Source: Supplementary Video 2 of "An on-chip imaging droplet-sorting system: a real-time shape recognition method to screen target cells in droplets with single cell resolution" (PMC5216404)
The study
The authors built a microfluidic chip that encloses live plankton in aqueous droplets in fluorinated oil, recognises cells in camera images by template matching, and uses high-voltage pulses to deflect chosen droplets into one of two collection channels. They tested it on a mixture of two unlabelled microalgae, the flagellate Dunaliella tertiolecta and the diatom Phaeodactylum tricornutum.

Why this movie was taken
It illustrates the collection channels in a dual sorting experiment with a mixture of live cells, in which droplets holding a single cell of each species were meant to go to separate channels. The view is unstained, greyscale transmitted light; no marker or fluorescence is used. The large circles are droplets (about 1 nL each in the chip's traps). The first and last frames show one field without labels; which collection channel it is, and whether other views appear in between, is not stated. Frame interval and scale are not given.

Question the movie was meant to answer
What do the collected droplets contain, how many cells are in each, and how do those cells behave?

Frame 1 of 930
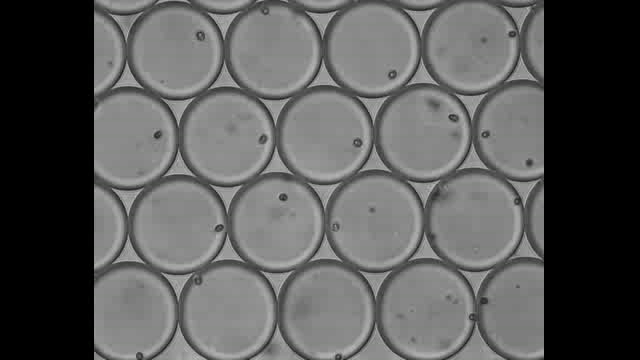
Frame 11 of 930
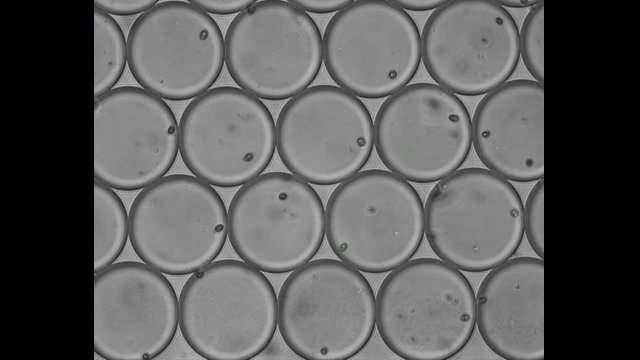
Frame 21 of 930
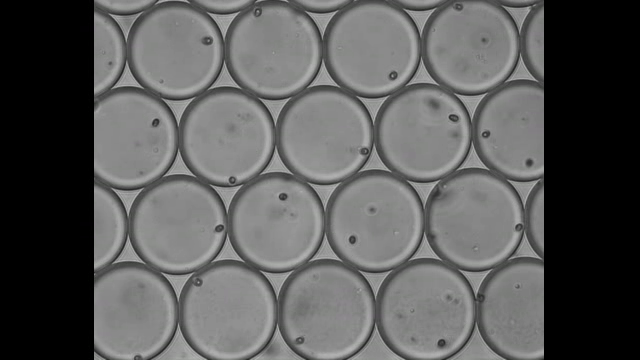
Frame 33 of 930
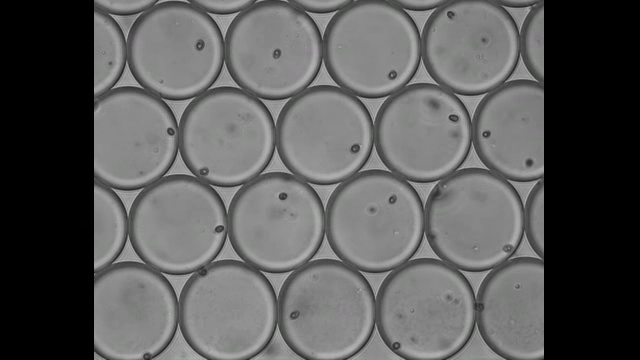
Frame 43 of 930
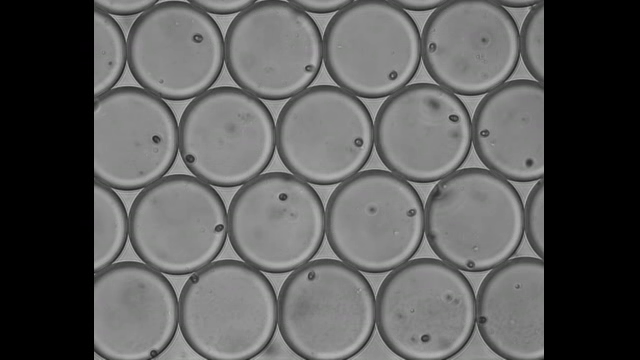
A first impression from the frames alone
A pivoting cell speeds up over many turns until its pivot slips. In the kymograph this cell's turns shorten progressively from about 37 frames to about 29. The last few before the break near frame 465 may be shorter still, about 26. The vertical extent of its trace stays much the same, so the cell turns faster on a similar circle rather than on a smaller one. The other clockwise pivoting cell, first in the top row, keeps about 41 frames per turn. Warming or a change of frame rate should have affected both, so the cause is probably local to this cell. One possibility is that a loosening hold lowers drag while flagellar drive stays constant, so that speeding up precedes detachment. Rising flagellar drive that eventually breaks the hold would look the same.

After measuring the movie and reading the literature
A tethered alga spins up, then re-pins nearby
In one of two pivoting algae, the cell turned about a fifth faster over several turns by passing more quickly through certain orientations, kept that rate for a while, then moved its pivot by roughly one body length and returned to about its old rate; whether the speed-up had anything to do with the move is untested.

One event in one of two pivoting cells cannot show that spinning up leads to slipping. Testing that needs many releases with flagella resolved, and the paper's other movie holds no pivoting cells.

What is seen is clear. A cell in the third droplet of the second row, Dunaliella by shape and motility, swings clockwise about one pole. Its turns shorten from 36-38 frames to 28-30 between about frames 150 and 290, on a nearly unchanged circle whose centre moves less than about half a pixel. A fixed centre favours an anchor over free spinning (inference). The rate then sits on a plateau to about frame 410, followed by one slow turn (32 frames) and one fast turn (26). Near frame 460 the pivot gives way. The cell loops irregularly at about a third of free-swimming speed, then pivots about a point 8.4 pixels away, at 34-41 frames per turn. It never escapes on film.

The clock is sound: free swimmers keep the same median speed throughout. The second pivoting cell quickened slightly at the same time, so a small shared part is possible.

Where in the turn was time saved? If drive or drag had changed uniformly, every orientation would have quickened in proportion. That is rejected for this cell before its slip (permutation p = 0.0006). When slow orientations are chosen on half the turns and tested on the rest, they hold about 60% of a turn but account for 93-103% of its change. Shifting the centre or using an elliptical path leaves the pattern. Something angle-dependent therefore eased: the hold, nearby debris or wall, or the drive itself. The film cannot separate these.

Several results count against the stronger story. The same cell quickened again after re-pinning with no slip and no detectable angle dependence (p = 0.54, nine turns). The second cell showed neither slip nor angle dependence (p = 0.92), and wandered between 36 and 47 frames. A random walk built from its turn-to-turn steps reproduces the main cell's fall in 6% of runs, although fluctuation about a fixed mean does not. The long plateau also separates most of the spin-up from the slip. The first reader's loosening hold is therefore partly supported for the spin-up and unproven for the slip.

The source paper, all five figures included, does not report pivoting. The nearest opened work shows tethered sperm rotating at smoothly varying rates, and Dunaliella tertiolecta adhering by its flagella and swaying on a pivot. What remains is one cell with orientation-specific spin-up and later re-pinning: a modest new case of known behaviour.

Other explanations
Probabilities overlap because rival 1 concerns the link to the slip and the others concern the spin-up. 
1) Slow wandering of turn rate, slip unrelated (about 50%). For: B wanders 36-47 frames; A after slip falls 40.8 to 34.1 with no slip; random walk reproduces A's fall in 6% of runs; tethered sperm rates vary smoothly. Against: fluctuation about a fixed mean never reproduces it; B and A after the slip lack the angle dependence. 
2) Uniform rise in flagellar drive, or uniform drop in drag (about 10%). For: path speed rises. Against: proportional scaling rejected in A before slip. Angle-dependent drive remains open (about 20%). 
3) Frame-rate change or warming as the whole cause (under 5%). Against: free-swimmer median 2.77-3.04 px/frame throughout. For a small shared part: B quickened about 6% at the same time. 
4) Tracking or centre artefact (under 3%): four phases, nine shifted centres and an elliptical phase agree. 
5) Unattached one-flagellum cell spinning in place (about 10%). For: known in Chlamydomonas. Against: centre fixed for nearly 14 turns, then an abrupt jump; flagella unseen. 
6) Rubbing on stationary debris near (350-352,148) or on the droplet edge (about 25%, one form of the best explanation). For: debris lies beside both circles. Against: the slowest octant is not at the debris.

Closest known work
Nearest: PMC5680276 (opened by keyword). Human sperm tethered by the head rotate about the tether at a rate that varied smoothly over time between 0 and 0.5 Hz, set by waveform. Same: slow rate change about a fixed tether. Differs: species; no slip or release in the passages read. 
PMC7582954 (opened by keyword): Dunaliella tertiolecta adheres to glass by its flagellar bends, some with pivoted swaying of the body; under a laser trap, flagellar-tip or body motion increases before detachment. Differs: laser-induced; no full turns or turn rates before release in the passages read. 
PMC12053360 (opened by keyword): uniflagellate Chlamydomonas body rotation, median 4.3 Hz in the top ten live cells. 
PMC9695637 (opened by keyword): Chlamydomonas with one flagellum removed orbits in microwells. 
PMC9683786 (opened by keyword): single algae in droplets; no pivoting match in the passages found. 
PMC7759384 and PMC3679542 (abstracts only): flagellar adhesion and gliding. 
Left as new: one Dunaliella whose spin-up was confined to particular orientations, followed later by re-pinning.

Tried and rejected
Frame-rate change: rejected as the main cause. Shrinking circle: rejected. Uniform scaling of the turn: rejected for A before slip, not for A after slip or for B. My earlier suggestion that the slow passage at octant 7 after re-pinning shows the same yielding hold is withdrawn as evidence: octant 7 is slow there, but the later quickening is compatible with proportional change. First reader's steady reference cell: not supported, B wanders. Body-axis angle by image moments was too noisy, so orbital phase was used; the first track of B had wrong coordinates and was redone. Four near-stationary cells gave no clean turns; one at (487,133) moved about 5 px near frame 800 with no prior rotation.

